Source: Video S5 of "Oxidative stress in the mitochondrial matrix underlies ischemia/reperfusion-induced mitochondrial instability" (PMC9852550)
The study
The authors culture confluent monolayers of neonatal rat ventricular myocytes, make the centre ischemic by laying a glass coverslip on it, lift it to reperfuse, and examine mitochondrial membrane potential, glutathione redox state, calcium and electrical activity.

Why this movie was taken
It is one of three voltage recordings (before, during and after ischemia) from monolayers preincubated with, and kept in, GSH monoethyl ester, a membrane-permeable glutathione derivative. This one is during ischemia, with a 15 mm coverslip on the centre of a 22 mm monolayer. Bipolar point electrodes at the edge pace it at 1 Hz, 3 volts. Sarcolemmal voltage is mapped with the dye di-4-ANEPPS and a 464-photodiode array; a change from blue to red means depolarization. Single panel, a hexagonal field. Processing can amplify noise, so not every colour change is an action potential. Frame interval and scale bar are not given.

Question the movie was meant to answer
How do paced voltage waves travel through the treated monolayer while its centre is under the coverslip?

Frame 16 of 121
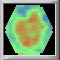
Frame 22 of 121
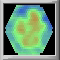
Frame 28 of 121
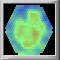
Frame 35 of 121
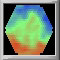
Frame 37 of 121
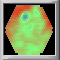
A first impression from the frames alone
Border pocket fires late on two beats, then fails on the next two. On beats 1 and 2 the pocket stays polarized while the outer rim beside it fires (frames 7 and 37). It then fires about two frames after its neighbour: strongly depolarized at frame 39, and at frame 9 according to my notes. On beats 3 and 4 the rim fires the same way, but the pocket stays polarized (frames 67-71 and 96-103). The late, late, missed, missed order is not alternation. It could be conduction into a border region passing from delayed to failed as excitability or coupling drops (inference). Delay before failure is the usual sequence at a current-to-load mismatch (established knowledge). A delayed border response is also a possible re-entry trigger, yet none follows here. With four beats, chance remains possible.

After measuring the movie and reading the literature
Ischemic border patch fires twice, then stops
In one sheet of rat heart cells, one small patch at the edge of the oxygen-starved zone fired late and briefly on the first two of four recorded beats and not on the last two, although the neighbouring tissue fired on all four.

This is one pocket in one monolayer over four beats. The tests that would settle it (raw photodiode traces, a longer recording, a registered coverslip edge, other dishes) cannot be run from the movie.

A paced wave enters at the bottom, runs around both sides and meets at the top, while the covered centre does not respond. The legend says the same and calls central flicker noise. One small pocket just inside the upper left rim behaves differently.

It fires on 2 of 4 beats. It rises 203 and 227 colour units, peaking at frames 9 and 39, then only 32 and 33 on beats 3 and 4. The adjoining rim rises 266-306 on 4 of 4. Diastolic noise measured the same way never exceeds 60, and core spikes never exceed 86 against 212 and 226 in the pocket. It is the only cluster in the field that switches. Before ischemia the same site fires on 4 of 4 beats, on time and for a normal duration. Noise is therefore a poor explanation. A faulty channel is less easily dismissed: the patch is over twice as wide as the smoothing kernel, but direct fits of noise blobs were unstable.

The two responses follow the rim by 1.69 and 1.75 frames and last about half as long as the rim's. Late, brief responses suit barely excitable ischemic tissue (inference). Between rim and pocket, all four beats show an early step, but only beats 1 and 2 grow into a later rise. On missed beats the signal falls with distance from the rim just as along the rest of the blocked border.

So the first reader's observation stands and the interpretation stands in part. Failure to conduct into the pocket is the best reading. Passage from delay to failure is not shown: neither delay nor amplitude worsens before the first miss, and this order arises in 1 of 6 random arrangements. Beat-1 amplitudes may be compressed by the colour scale. The rim drive is slightly lower on beat 3 than beat 2 at 6 of 6 facing sites, so a contribution from the rim is not excluded. The cause, and any role of GSH-MEE, is untested.

The source paper does not describe this in the text, supplements and figures examined. The kind of event is known: the nearest result opened is a 1 Hz ischemia model with transient block after every two or three contractions. Other models give 2:1 or 3:1 conduction. What is left is a possible live example in cultured cells, worth checking in the raw recording.

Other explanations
1. Processing noise, as the legend says of central activity: about 4%. Against: more than twice the largest core spike, beat-locked, later than the rim.
2. Faulty photodiode or interpolation artefact: about 10%. Against: normal in S4, similar time course on both captured beats, fitted width over twice the smoothing kernel. For: direct noise-blob fits were unstable, so width is not decisive.
3. Optical spill or electrotonus from the rim: about 3% for beats 1-2, since the pocket peaks later and above the falling rim. It does account for the residual on beats 3-4.
4. Spontaneous local firing: about 5%. Against: exact 30-frame interval; but only two events.
5. Other or unknown: about 3%.
Within conduction failure: intermittent block versus lasting recruitment into the inexcitable core, about 60:40 and undecidable from four beats. Weaker rim drive instead of lower pocket excitability: possible, small change only. Light or dye damage: top-rim amplitude holds at 314; not otherwise tested.

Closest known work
Nearest: PMC13410128 (opened by search terms), 1D human ischemia model. At 1 Hz with intermediate coupling, block is transient, occurring after every two or three regular contractions. Same: 1 Hz pacing and failure after successful beats. Differs: simulation, human cells, one dimension. Left as new: only a possible live example, 1 pocket over 4 beats, at a coverslip-ischemia border.
PMC8923475 (opened), simulation: 2:1 alternating block beside an ischemic border zone. Differs: strict alternation, model, wave break-up.
PMC4184874 (opened), simulation: 2:1 and 3:1 conduction, then complete block, as sodium conductance falls in border-zone fibres. Differs: drug block, old infarct.
PMC3174161 (opened), model based on neonatal rat monolayers with an ischemic boundary: spirals and ectopic activity on recovery. Differs: no paced intermittent capture in the passages read.
PMC9852550 (source; opened): same recording, effect not described.
No experimental paper with the same beat sequence was found; the search covers only open papers' titles and abstracts.

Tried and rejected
A second switching site at the upper right (36-38, 12-14) between beats 1 and 2: a few edge pixels near threshold; none passes the stricter criterion.
Growing delay before failure: not seen at this frame rate.
Clear loss of rim drive before failure: not seen at the adjoining rim (306 to 293), but a small fall from beat 2 to beat 3 is present at 6 of 6 facing sites. A larger fall at (20,13), 241 to 193, comes on beat 4, after the first miss.
Special subthreshold response on missed beats: rejected; equals the border elsewhere.
Noise-blob widths as a single-channel control: inconclusive, fits unstable.
Earlier rim arrival on beat 4: similar in S4, treated as sampling.
Repeated frames: none seen; the smallest frame change is 10 units and the largest changes fall at paced wavefronts.

